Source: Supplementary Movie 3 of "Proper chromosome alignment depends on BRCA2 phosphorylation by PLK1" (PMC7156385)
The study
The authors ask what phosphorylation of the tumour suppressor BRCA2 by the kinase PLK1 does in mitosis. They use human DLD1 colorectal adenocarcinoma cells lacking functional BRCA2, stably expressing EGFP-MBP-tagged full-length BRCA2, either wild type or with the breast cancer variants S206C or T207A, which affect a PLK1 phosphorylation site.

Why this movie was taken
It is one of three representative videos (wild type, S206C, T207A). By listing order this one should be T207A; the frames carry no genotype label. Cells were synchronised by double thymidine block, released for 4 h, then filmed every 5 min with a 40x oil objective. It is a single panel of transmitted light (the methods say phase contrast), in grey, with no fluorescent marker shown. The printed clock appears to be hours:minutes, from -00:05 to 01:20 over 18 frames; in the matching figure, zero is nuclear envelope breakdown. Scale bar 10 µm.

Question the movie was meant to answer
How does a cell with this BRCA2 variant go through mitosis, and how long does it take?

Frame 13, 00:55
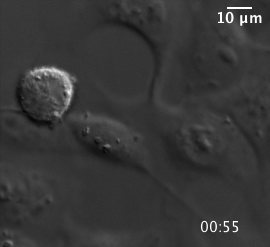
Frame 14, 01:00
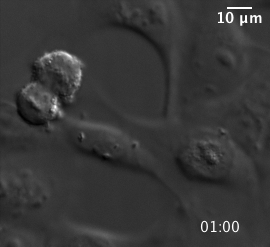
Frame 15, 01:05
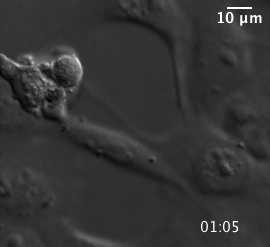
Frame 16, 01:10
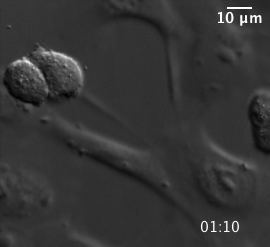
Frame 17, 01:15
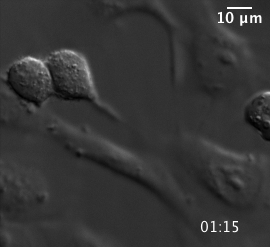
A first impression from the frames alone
Violent but reversible cortical distortion between furrowing and two smooth daughters. Seen: two joined lobes with a deep furrow at 01:00. At 01:05 there is an angular mass, a smooth sphere about 12 µm across and rounded bodies about 7-8 µm across. By 01:10 there are two compact domes. Known: furrowing raises cytoplasmic pressure, and polar blebs can relieve it. Inference: this is an unusually large shape instability, perhaps driven by an imbalance of tension or volume between the lobes. After an hour of rounding the cortex may be more contractile, or less firmly attached to the membrane. If excess blebbing follows long mitoses, it would be a physical after-effect of the delay and not a direct BRCA2 effect. The companion wild-type cell showed nothing comparable at the same sampling, but that is one cell against one.

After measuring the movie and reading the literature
Dividing cell contorts briefly, then recovers
In one of three filmed cells, a BRCA2-variant cell is seen in a single frame just after its furrow appears as an angular mass with large round bulges, and five minutes later it is two smooth daughters; this resembles the surface blistering that dividing cells are already known to show, but the cause was not tested and nothing here ties it to BRCA2 or to a slow mitosis.

What could not be tested comes first. The film has one focal plane, one frame every five minutes and no marker for membrane, myosin or DNA, so no cause can be tested. The one comparison with delay goes against the first reader's idea.

The event itself is real: one frame, in one of three filmed cells. A T207A cell is a 22 µm sphere at 00:55 and a furrowed two-lobed cell at 01:00. At 01:05 it is an angular mass touching the image edge, with a smooth 12-13 µm sphere and two bodies of about 6-10 µm. At 01:10 it is two compact daughters, which then spread. Brightness and sharpness are steady and neighbours continuous, so it is not a splice or focus jump.

The first reader's sizes hold. One measurement weakens the picture: treated as ellipsoids, the visible bodies at 01:05 sum to about 3,800 µm3, against 5,900 before division and 5,600 after. A third of the cell is hidden, out of focus, or badly outlined. The sphere, with a blurred halo above it, may be a giant bleb or the sharp part of a daughter. Outline indices do not help: they are as low in the spreading daughters of frames 17-18.

I judge large transient blebbing or contraction the best account, about 65%. Awkward viewing of turning, spreading daughters is about 22%, another cell or debris about 8%. That the bodies are blebs is inference; no bleb is seen to grow or retract.

Neither companion cell shows anything of this size (0 of 2). Wild-type daughters are smooth with small ruffles; S206C daughters are somewhat bent, with small beads. The S206C cell was also delayed, dividing at 50 min, so 1 of 2 delayed cells shows the collapse. A link to long mitosis or to T207A has no support here.

The paper neither describes nor plots it. Fig. 4d prints this cell at 60 and 75 min and skips 65. It measures duration, and argues from rare tetraploidy that cytokinesis is unaffected. Successful division here fits that.

The nearest paper opened, PMC4444126, describes violent contractions at mitotic exit in field-treated cells, and milder, faster-resolved blebbing in sham-treated HeLa. Control HeLa cells also bleb at anaphase poles; CLIC1/4 loss and trailing chromatids exaggerate blebbing. Those control polar blebs are called small, so this case looks large, but I read no size distribution and cannot call it exceptional.

What is left as new is one striking frame from one cell. The authors' other recordings could be scored for distortion against duration.

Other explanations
1. Mostly ordinary telophase seen awkwardly (about 22%, raised after the volume check): daughters at different heights, turning or starting to spread, so one plane cuts one as a small circle and the other as an angular shape. For: missing third of the volume in frame 15, halo around the sphere, lobe axis turned between frames 14 and 16, daughters spread in 17-18. Against: both re-round between 01:05 and 01:10, and two extra round bodies lie between them. 2. Bodies or angular mass belong partly to another cell or debris (about 8%). For: mass reaches the left edge, faint neighbour at lower left, particles ride on nearby cells. Against: neighbour and particles remain recognisable in frames 14-18, no surplus 7-12 µm body in frame 16, and adding a foreign cell should raise, not lower, the visible volume. 3. Splice, focus jump or apoptosis (together about 5%): steady brightness and sharpness, recovery and spreading speak against. Possible causes inside the best account, not separate rivals: long mitosis or T207A (about 5-6%; 1 of 2 delayed cells shows it, the S206C one does not, genotype and duration confounded); trailing chromatin (untestable, DNA invisible; raises blebbing in fly neuroblasts; in T207A fixed cells lagging chromosomes rose but bridges did not significantly).

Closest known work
Nearest: PMC4444126 (opened, passages read). HeLa and MDA-MB-231 cells in alternating electric fields show violent membrane contractions and blebbing at metaphase exit; sham-treated HeLa cells also bleb, less often, and resolve it faster; a small number of treated cells still divide; it states that loss of ECT2, anillin or septins gives violent blebbing. Same: abrupt distortion at mitotic exit, also without the perturbation, with recovery. Differs: cell line, induced cause, often failed division; I read no bleb sizes. PMC8065111 (opened): small polar blebs in control anaphase HeLa, more and everywhere after DIAPH1 loss. PMC6933522 (opened, passages): CLIC1/4 knockout gives abnormal polar blebbing and furrow regression; here division succeeds. PMC5569077 (opened, passages): blebs with trailing chromatids in fly neuroblasts and with prolonged Pebble activity. PMC10185344 (abstract only): ROCK inhibition causes cytokinesis failure in BRCA2-deficient cells. Left as new: only that one T207A DLD1 cell did this and still divided. No paper tying bleb size to mitotic duration appeared in my searches, which is not proof of absence.

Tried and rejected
Automatic texture segmentation: it leaked into neighbours in Movies 1 and 2, so no cross-movie shape statistic is claimed; in the main movie solidity and circularity are as low in frames 17-18 as in 15. Automatic circle fit to the sphere: top fit misplaced; hand ellipse used, 2nd-4th fits as a check. Volume accounting in frame 15: visible bodies sum to 3,829 of about 5,600-5,900 µm3, against a complete view of the cell. Background registration: low correlations (0.37-0.66), view drifts; not used. A two-lobed granular body entering at right from 01:10 is cut by the image edge and uninterpretable. Literature searches for duration against blebbing: none found.

